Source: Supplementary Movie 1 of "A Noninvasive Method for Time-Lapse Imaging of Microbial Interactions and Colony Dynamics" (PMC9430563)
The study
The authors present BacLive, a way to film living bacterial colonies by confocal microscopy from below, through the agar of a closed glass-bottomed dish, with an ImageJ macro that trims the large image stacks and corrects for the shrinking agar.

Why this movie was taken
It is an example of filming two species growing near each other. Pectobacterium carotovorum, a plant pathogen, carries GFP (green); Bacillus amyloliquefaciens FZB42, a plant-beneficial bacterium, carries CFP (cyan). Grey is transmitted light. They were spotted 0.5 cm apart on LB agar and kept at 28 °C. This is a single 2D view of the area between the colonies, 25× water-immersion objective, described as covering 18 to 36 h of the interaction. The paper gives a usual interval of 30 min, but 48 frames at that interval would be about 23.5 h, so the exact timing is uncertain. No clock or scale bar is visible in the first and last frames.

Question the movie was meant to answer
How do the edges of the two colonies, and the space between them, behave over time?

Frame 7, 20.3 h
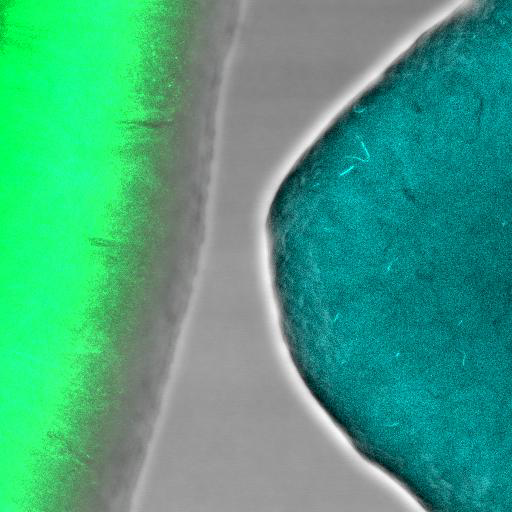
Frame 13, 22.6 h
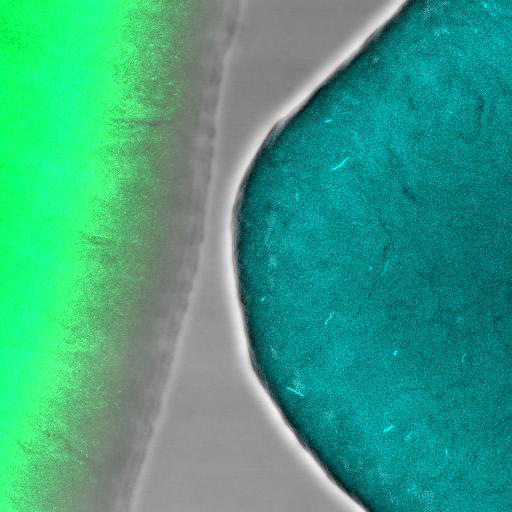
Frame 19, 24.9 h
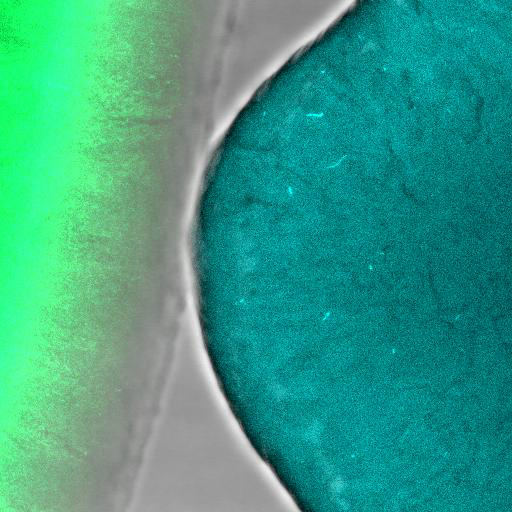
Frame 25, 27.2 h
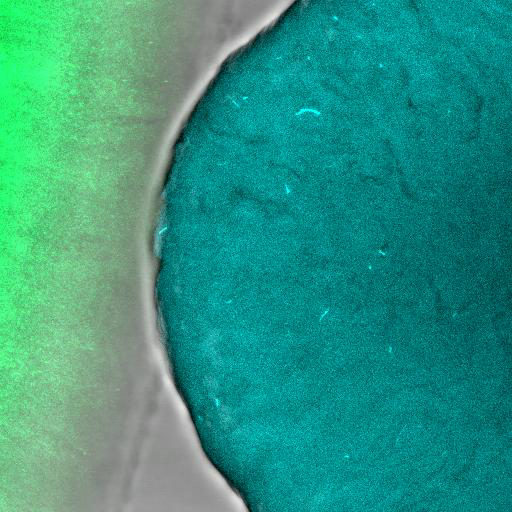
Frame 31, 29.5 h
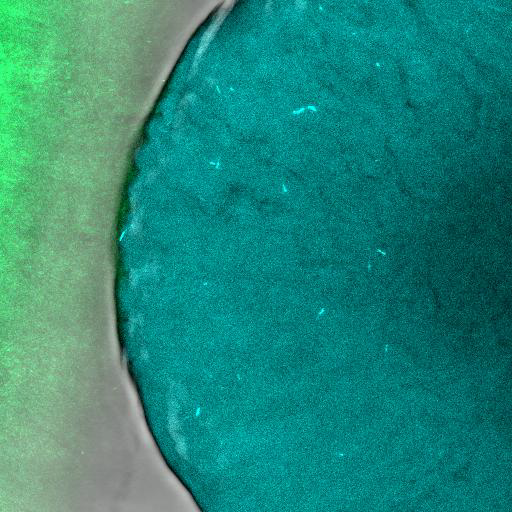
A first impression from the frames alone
A wave of GFP loss and optical clearing moves inward through P. carotovorum from before contact. Seen: the bright GFP zone retreats along the whole front, including far from the lobe, starting hours before contact, and the belt it leaves becomes more translucent. Early on, the deep interior brightens. Loss of reporter alone would not make the colony clearer. Inference: the layer thins, flattens, lyses or redistributes its cells. FZB42 makes diffusible antibacterials in other work, but nutrient loss, ageing and focus drift with shrinking agar are not excluded.

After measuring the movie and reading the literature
Plant pathogen colony clears inward before its rival arrives
In one filmed field, hours before a neighbouring Bacillus colony touched it, the near edge of a Pectobacterium colony began to lose its green glow and become more see-through, and this spread inward over the following hours; whether the cells were dying, and whether Bacillus caused it, was not tested.

What cannot be decided comes first. No Pectobacterium colony was filmed alone, no FZB42 mutant was used and no viability stain was applied, and I have one field. Killing, and Bacillus as its cause, remain untested.

What is seen is solid. Between frames 1 and 17, green fluorescence fell in 6 of 6 rows at each of three depths. Transmitted light relative to the empty gap rose in 9 of 9 depth bands. The change was under way in frames 1-5, when the FZB42 tip was still roughly 80-95 um from the Pectobacterium edge; contact came near frame 16. The early brightening is present, but in one unclipped corner.

Is it a wave? The half-clear level reached 8 of 8 scorable bands in order of depth, at about 9 um/h (scale read from a figure bar, interval supported by the clocks). Yet a wedge fading everywhere at once would also give an ordered contour. A clear delay before clearing shows in only 3 of 9 bands; the deepest band lacks it, and three bands share a strong fall in frames 11-15. Stray light might mimic the delay. The green front itself is unreliable at depth because 84-100% of pixels at 84-151 um are clipped early. The coloured overlay does not create the clearing.

The paper's sections and isosurfaces suggest a lower layer later on, but they rely on GFP, and a raised ridge forms beside FZB42, so thinning is inferred and not uniform. CFP inside FZB42 also declines, a caution against reading all dimming as killing.

One plate cleared only on the FZB42-facing side, and FZB42 compounds lyse another plant pathogen. That favours a diffusible effect. Within the field, however, timing did not follow the nearest lobe: parts farther away decayed slightly faster at all three depths tested, and initial transparency predicted timing better, which is partly built into a threshold measure. An inhibitor spread evenly and starvation of an arrested colony both fit.

The source paper states that Pectobacterium dies as FZB42 advances, also says a viable edge population remains, and displays the lower layer, but plots edge speeds and gap only. What remains new is the pre-contact onset, the optical clearing and the depth order, in one field. Distance inhibition by Bacillus is well known. I call it a new case of a known kind. A solo colony with unsaturated z-stacks and a viability stain would decide it.

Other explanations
Nutrient depletion or ageing of an arrested colony (about 0.3 as main cause): fits the pre-contact start, indifference to the lobe and simultaneous CFP decline inside FZB42. Fig. 3A near/far asymmetry is against pure ageing, but near-side nutrient competition would also give it. Needs a solo colony: cannot be run.
Flattening or redistribution without death (about 0.1 as main cause): fits interior brightening and the ridge; the visible edge near rows 460-490 does not spread outward (it recedes 6-10 px by frame 31), and GFP later falls at all scored depths. Needs integrated unsaturated z-stacks: cannot be run.
Focus or z drift, attenuation, bleaching or plasmid loss (together about 0.1 as main cause): drift of about 2.5 um/h is real, and the authors report no significant bleaching. Focus could explain interior brightening. Bleaching or plasmid loss alone would not clear transmitted light. Sharpness was not measured, only judged by eye.
Display saturation and a uniformly fading wedge (contributing, not exclusive): explains much of the moving green contour and possibly part of the transmitted-light order; it does not explain the 4 h plateau in three bands unless stray light does.

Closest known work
Nearest: PMC9430563 (opened; the source). Same movie; states P. carotovorum death and displays the lower, dimmer layer. Left as new: onset before contact, transmitted-light clearing and depth order, measured in one field.
PMC4534799 (opened): FZB42 difficidin and bacilysin kill and lyse Xanthomonas; same producer, different target, purified compounds, no colony imaging.
PMC6616379 (opened): B. amyloliquefaciens KC-1 inhibits P. carotovorum on plates and carries difficidin and bacilysin genes; plate-scale growth inhibition, not clearing of a standing colony.
PMC5816801 (opened): Bacillus isolates inhibit P. carotovorum on LB; endpoint scores.
PMC12911350 (opened): Bacillus pumilus makes a lysis zone in an approaching Vibrio colony via amicoumacin; distance effect, different species, no comparable front read.
PMC5515258 (opened): B. subtilis eliminates B. simplex colonies after engulfment; contact first.
PMC6478825 (opened): same imaging method, B. subtilis and P. chlororaphis; invasion without widespread death.

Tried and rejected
Overlay artefact: rejected. Lateral drift: rejected. Lobe proximity as pacemaker within this field: not supported at 71-105 um depth; weakly positive at the shallowest depth (+0.19). Uniformly fading wedge: not fully rejected; it fails in 3 bands but the deepest band and the shared frame 11-15 fall favour it. Green-only tracking at depth: unreliable through clipping. Checks failed on a missing module and NaN values. My first draft overstated the initial FZB42 distance (150-200 um) and the regularity of the delay; both are corrected. No calls remained for further tests.

